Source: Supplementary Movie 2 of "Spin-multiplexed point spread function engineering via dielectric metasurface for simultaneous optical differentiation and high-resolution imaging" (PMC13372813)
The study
The authors build flat single-layer lenses (metasurfaces of silicon nanopillars) that form an image and at the same time compute a spatial derivative of the light field. The derivative order is chosen by the circular polarization of the incoming light.

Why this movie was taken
It is a live-cell test of device MS2, which gives 2nd-order differentiation with left-handed (LCP) and 3rd-order with right-handed (RCP) input. Live Euglena cells are imaged; no stain or treatment is mentioned. Images are greyscale: brightness reflects spatial changes in the amplitude or phase of the light, not a marker. By design, one sharp step gives two lines in 2nd order and three in 3rd order, so parallel lines need not be separate structures. The opening title card reads LCP input, RCP output, 2nd-order, played at 3x speed; a 3rd-order part probably follows, but this is not confirmed from the frames seen. Recorded at 30 frames per second; a clock in seconds is printed. No scale bar is visible in the frames seen.

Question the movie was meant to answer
What can be seen of live, unlabelled Euglena cells over time in these differentiation modes?

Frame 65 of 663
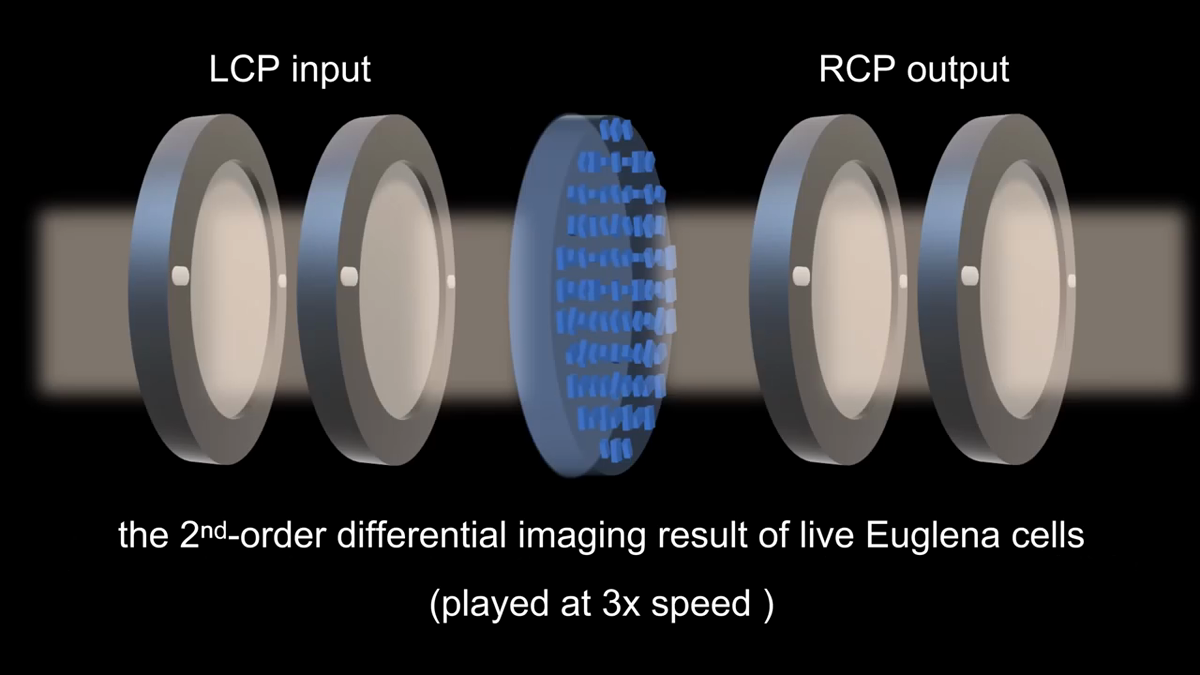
Euglena is a single-celled, usually photosynthetic flagellate, and none of its cells is in view yet: this frame is a title card announcing live cells in 2nd-order mode, so their physiological state cannot be judged. From other work, the cell is wrapped in a pellicle, made of interlocking protein strips beneath the plasma membrane and backed by microtubules. Where the strips can slide past one another, the cell can round up, bulge and stretch, the movement called metaboly. A single emergent flagellum, beating from a pocket at the front, pulls the cell forward while it rolls, and a photoreceptor at the flagellar base, shaded by the eyespot, steers it relative to light. Inside lie chloroplasts, a nucleus, a contractile vacuole that expels water, and often dense paramylon granules, the carbohydrate store.

Without stain, contrast should come from steps in refractive index or absorption, most strongly at the pellicle and around plastids and granules. The movie can therefore test whether the outline, internal bodies and shape changes of living cells can be followed. A doubled outline would be expected from one sharp boundary, so it need not mean two membranes. The flagellum is probably thin enough to be missed. Playback is threefold, so any movement will look faster than it was.

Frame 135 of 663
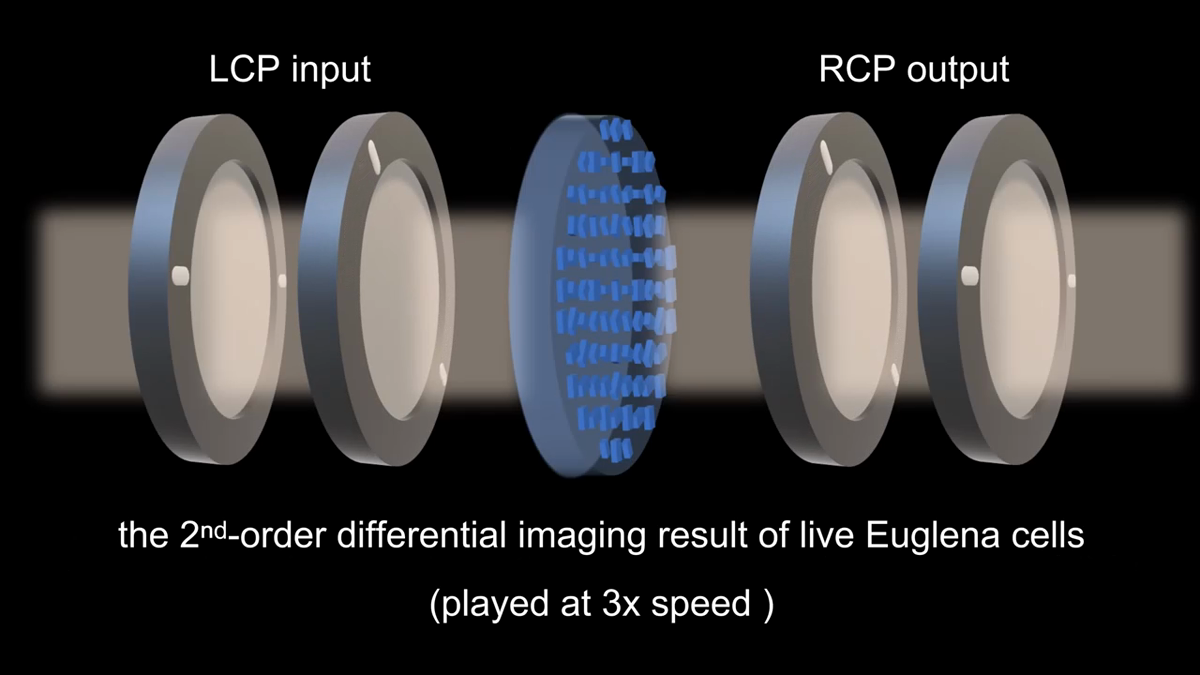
No Euglena cell has appeared yet, so this interval says nothing about how the cells swim, change shape or respond. The title animation only turns the two inner optical elements, probably quarter-wave plates setting the circular polarization, while the caption still announces 2nd-order mode. It shows no treatment or stimulus being given to the cells.

Polarization could still matter for reading the cells later. From other work, paramylon is a highly crystalline β-1,3-glucan, and its granules are birefringent, meaning they alter the polarization of light passing through them. Depending on where the sample sits relative to the polarizers, which the card does not show, granules might therefore stand out for that reason as well as for their refractive-index step. A strong internal feature would then not by itself identify a granule, plastid or nucleus.

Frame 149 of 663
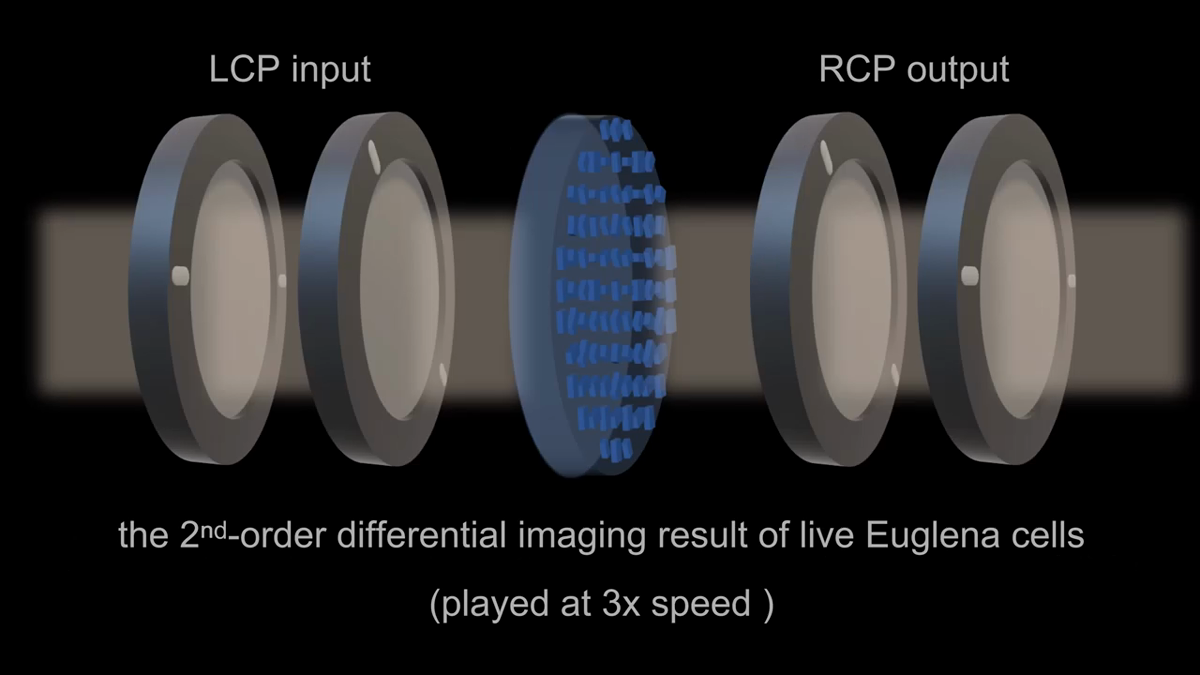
No Euglena cell is in view yet, so the state and behaviour of the cells are still unknown. The title card is only dimming as a whole, probably a fade before the live recording, and this is not a change in the light reaching the cells.

When cells appear, the first thing to settle is how they are moving. A cell driven by its flagellum should travel and roll while keeping its outline, whereas metaboly should change the outline, with bulges passing along a body that may hardly travel. Internal bodies that shift while the outline holds still would point to rolling in place or to movement of the cytoplasm. Drift in the medium would probably carry neighbouring cells the same way, so movement in a shared direction would be weak evidence of swimming.

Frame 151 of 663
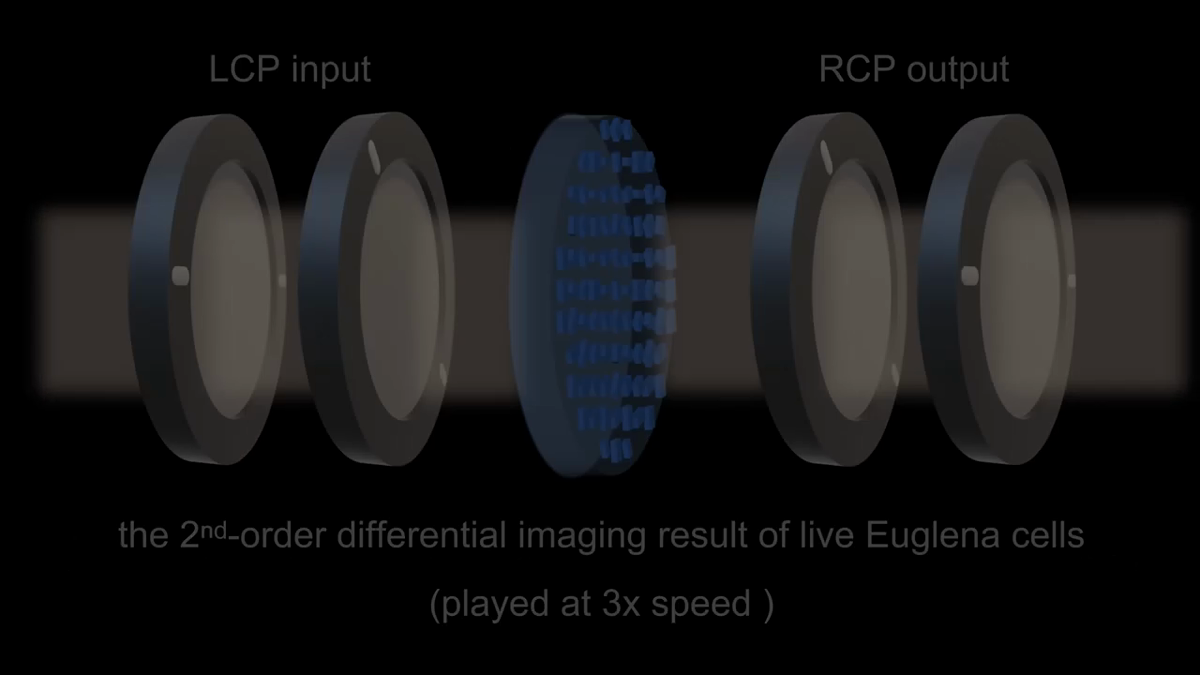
The Euglena cells are still out of view, so nothing can yet be said about how they swim, deform or respond. The title card has only dimmed further, evenly and with its drawn parts unmoved, which supports the earlier reading of a fade before the recording and gives no sign of a light stimulus to the cells.

That distinction matters because Euglena does react to real light changes. From other work, a sudden rise or drop in light can make a swimming cell tumble, pause or turn. The response to a rise involves a light-activated enzyme of the photoreceptor that makes cyclic AMP (PMC8911436); the response to a drop should not be credited to that enzyme without further evidence. If cells turn soon after they appear, this fade should not be taken as the trigger, and the imaging light itself would be a possible one.

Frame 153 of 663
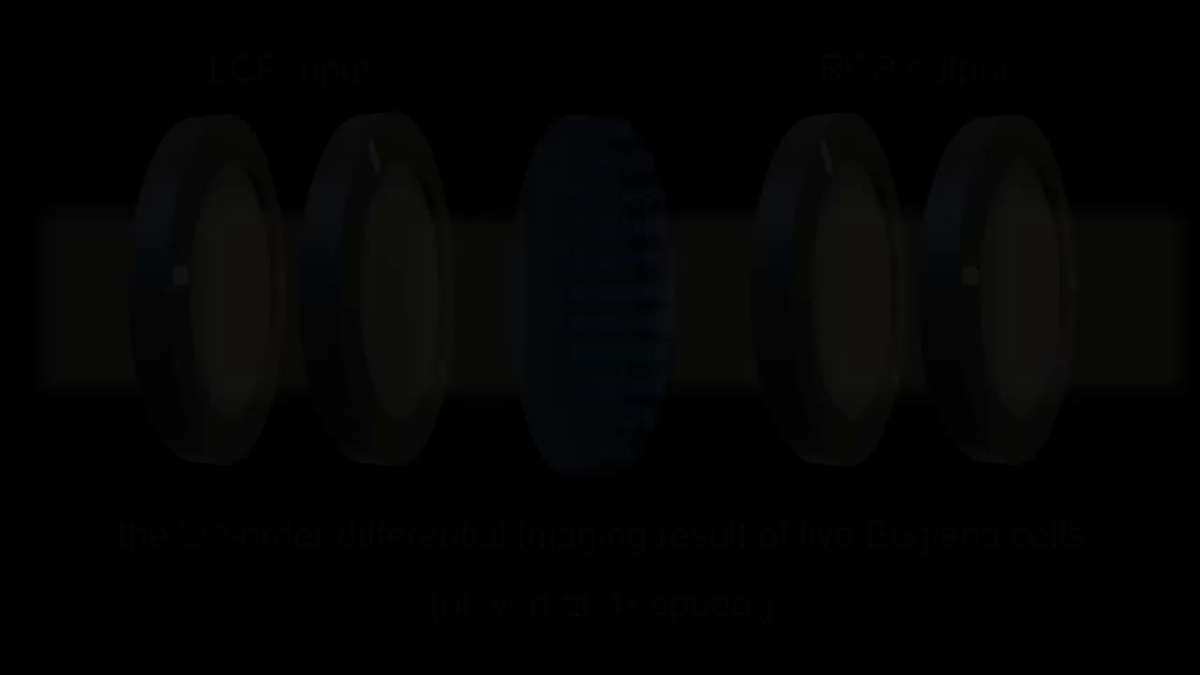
No Euglena cell has come into view, so nothing about swimming, shape change or response can be read from this interval. The title card has faded almost to black with its drawn parts in place, which fits the fade already described and says nothing about the light reaching the cells.

Once cells appear, timing should help to tell their movements apart. From other work, the flagellum of Euglena gracilis beats at 20 to 40 per second and the swimming cell rolls about once per second (PMC11588070), while a cycle of metaboly usually takes several seconds or longer. Thirty frames per second played threefold leaves only about ten frames per second of the cells' own time, so single beats cannot be followed, whereas rolling and metaboly should be slow enough to see. Any rate should be taken from the printed clock.

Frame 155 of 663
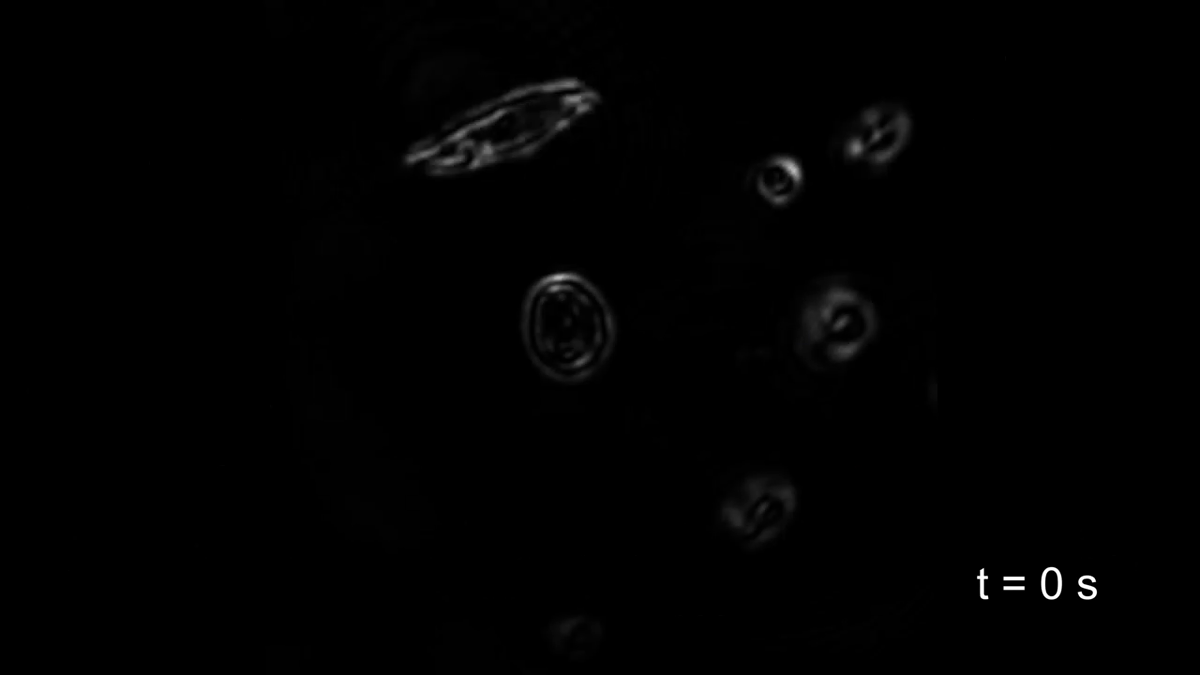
The Euglena cells are now in view at clock zero, and they hold very different shapes. One is a long spindle tapering to a narrow tip, the form expected of a stretched pellicle. A neighbour is a smooth, broad oval, and the other bodies are smaller and rounder. The rounded ones may have contracted by sliding their pellicle strips, be resting cells, or be spindles seen end-on; a single moment cannot separate these. The smallest ring might not be a Euglena cell at all.

The oval's paired contour fits one cell boundary in 2nd-order mode, as expected. Inside it lie scattered specks, and the spindle has strong contrast toward its ends around a quieter middle. Plastids and paramylon granules are likely sources, and the quiet region could hold the nucleus, but neither is identifiable. The hazier cells probably lie at other depths. No flagellum is visible, which does not show that it is absent, and movement cannot yet be judged.

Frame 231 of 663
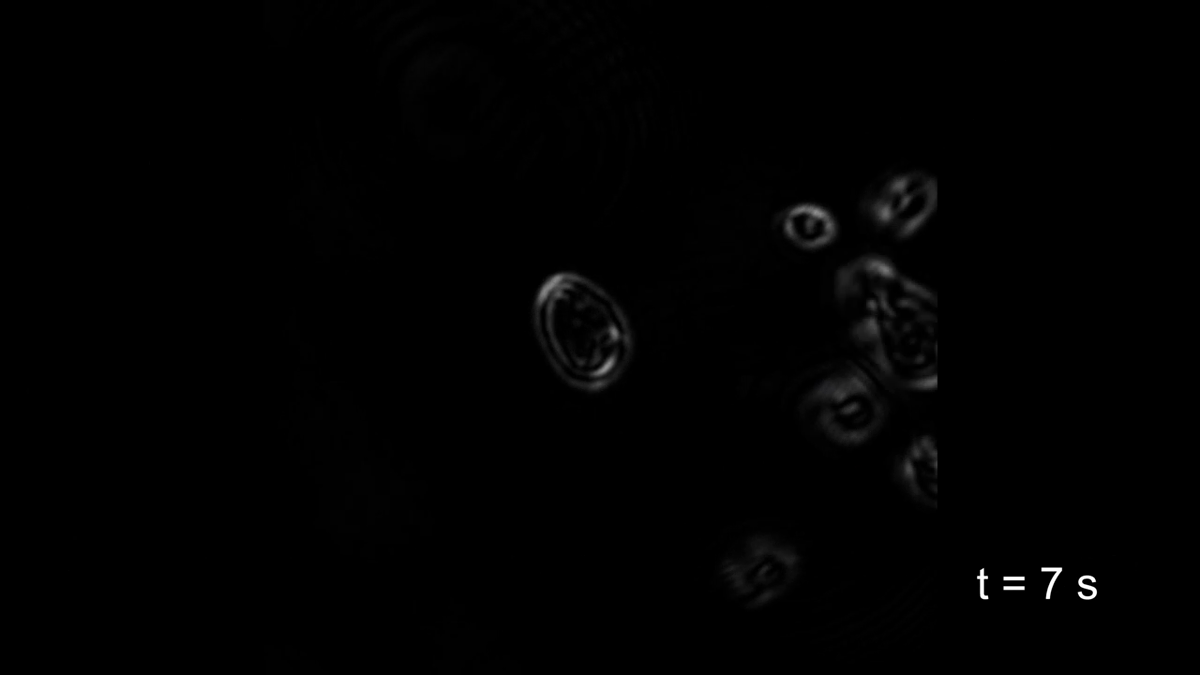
The oval Euglena probably changes its own shape while staying nearly in place, as in metaboly. It lengthens a little until 2 s, becomes nearly round in about a second, stays compact until about 5 s, then lengthens more slowly into a tilted oval by 7 s. Width grows as length falls once it is round, as expected if pellicle strips slide around a roughly constant volume. The first shortening comes with little widening, so some tipping may contribute. Its specks rearrange while it is round, but strong contrast returns at the same ends when it lengthens again.

The spindle swims out of view within 0.8 s, at about one and a half of its own lengths per second. Its long axis swings widely as it goes, as expected of a cell rolling along a helical path. A small round body about half the oval's width crosses the field in the same second at nearly four oval lengths per second, and a similar one crosses between 4 and 6 s. They are active swimmers, but so small and fast that they may be another flagellate. A large cell rich in internal detail arrives between 6 and 7 s.

The small ring and the hazier cells move slowly in much the same direction, their internal patterns largely kept, which suggests flow or settling. The oval hardly shares this, so it may be lightly attached or at a different depth.

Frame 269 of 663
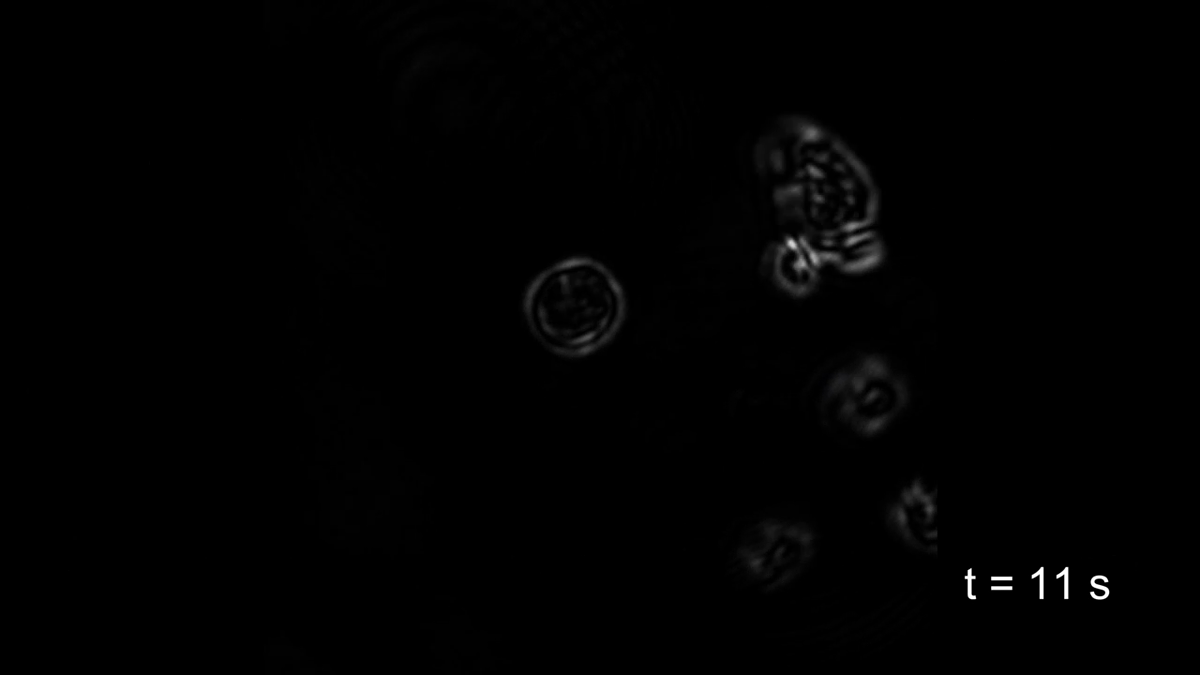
The oval Euglena contracts a second time, which strengthens the metaboly reading. It keeps lengthening until about 9.5 s, when it is half as long again as it is wide, then becomes nearly circular by 11 s, mostly within one second. It loses a quarter of its length and gains about a tenth in width, as pellicle strips sliding around a fixed volume would produce. As in the first cycle, lengthening is slow and shortening fast.

The large cell is rolling as it moves. Its narrower end swings from side to side and returns to the same view about once per second, which matches the roll of about 1 Hz known for swimming Euglena gracilis (PMC11588070). Its changes between round-ended, blunt and tapered outlines are therefore probably one bent body seen from successive sides, not deformation. It meets the small ring and another small body, and both end up beside its trailing end, so it probably pushes past them or drags fluid around them, though partial overlap in depth is possible. Bright lines where they meet need not be new structures.

Two hazy cells reverse their shared drift at about 8 s, soon after the large cell arrives, while the edge cell keeps its course. One uniform flow cannot explain both; currents stirred by swimmers might.

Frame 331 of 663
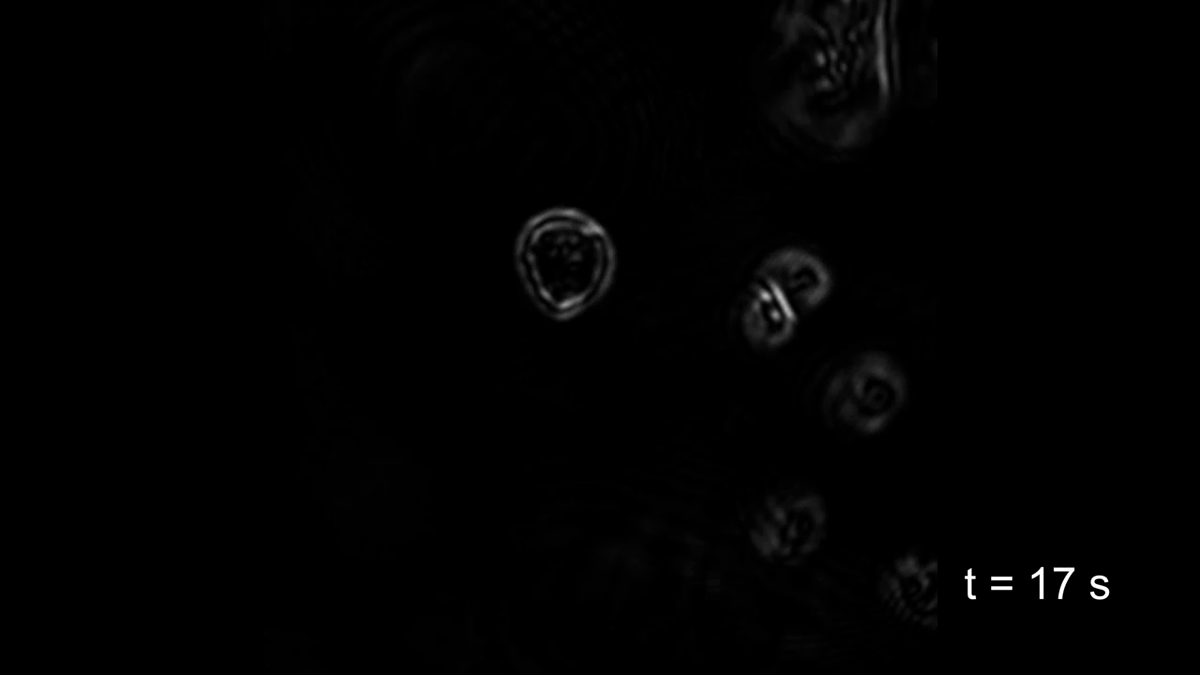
The oval Euglena goes through a third shape change, again lengthening slowly and shortening fast. It stays round until 13 s, stretches to a clear ellipse by about 16.5 s, and within a second is compact and tapered at one end. Its longest moments fall near 2, 9.5 and 16.5 s, a fairly regular cycle of about 7 s. The taper, with projected area roughly constant, favours pellicle sliding over simple tipping, though the long axis now points another way, so the cell may also have turned.

The first large cell pulls clear of the two small bodies and goes on rolling about once per second. The rounded lobe at its leading end appears, straightens and returns with each turn, so it is the cell's own narrower end and not a second small cell. The cell then turns nearly end-on at about 15.5 s and lengthens again. A second large cell enters at 14 s, crosses the small bodies at 15 s and lies beside the first by 16 s, far faster than the drift, alternating between side-on and end-on views as a turning swimmer would. It slips out of view by about 17 s and the first one remains.

The small bodies lie close but separate until the second cell crosses them. A bright line then appears between them and stays after it has moved off, so it probably pressed them together. This is contact, not division.

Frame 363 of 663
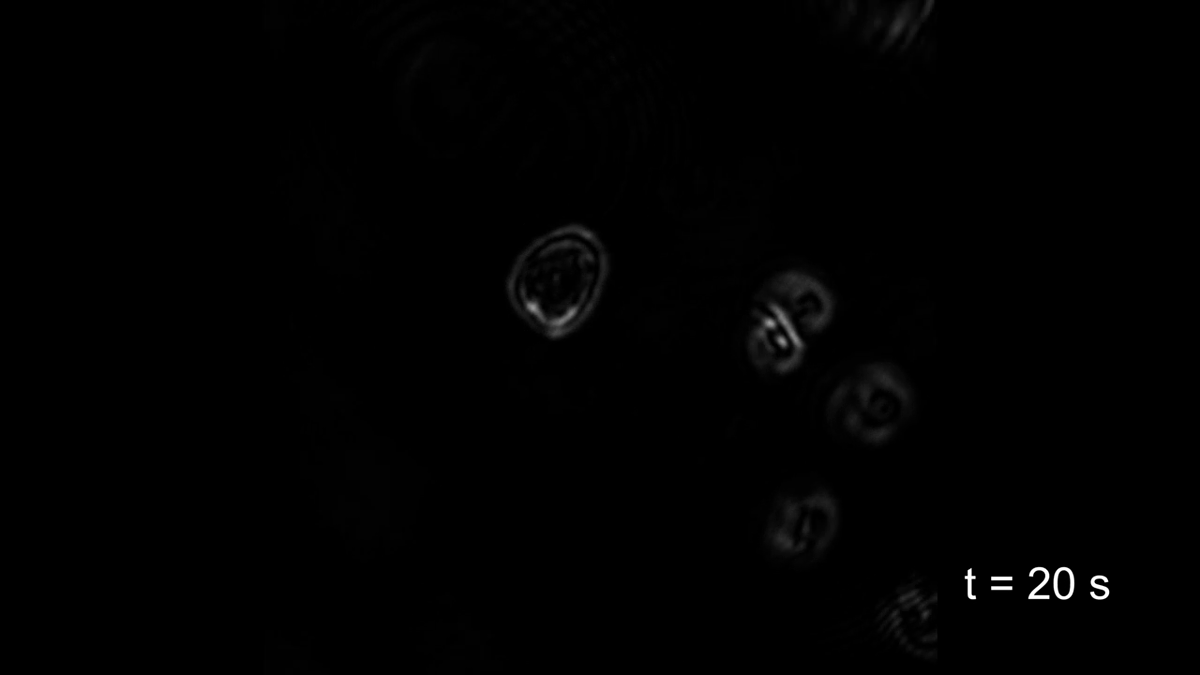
The oval Euglena starts another lengthening, which favours repeated metaboly. It loses its taper by 18 s, stays nearly circular until about 20 s, then narrows into a tilted, angular oval that is still only a quarter longer than wide at the end of this interval. This lengthening is quicker than the earlier ones but unfinished, so it does not yet break the pattern of slow lengthening and fast shortening. Its specks rearrange even while the outline is round, so internal movement or turning probably accompanies pellicle sliding.

A small round body swims right across the scene in about one and a half seconds. It enters at 18.6 s, passes a hazy cell, slips between another hazy cell and the apposed pair, and reaches the large cell at 20 s, where it is lost. It covers about four oval lengths per second and is about half the oval's width, like the small swimmers of the first seconds, so it may not be a Euglena. The pair is not visibly disturbed by its passage.

The large cell leaves unevenly as its internal pattern changes, consistent with locomotion and turning. The pair moves as a unit and keeps its junction. The oval at first shifts the same way as the pair and then moves back, which weakens the suggestion that it is attached.

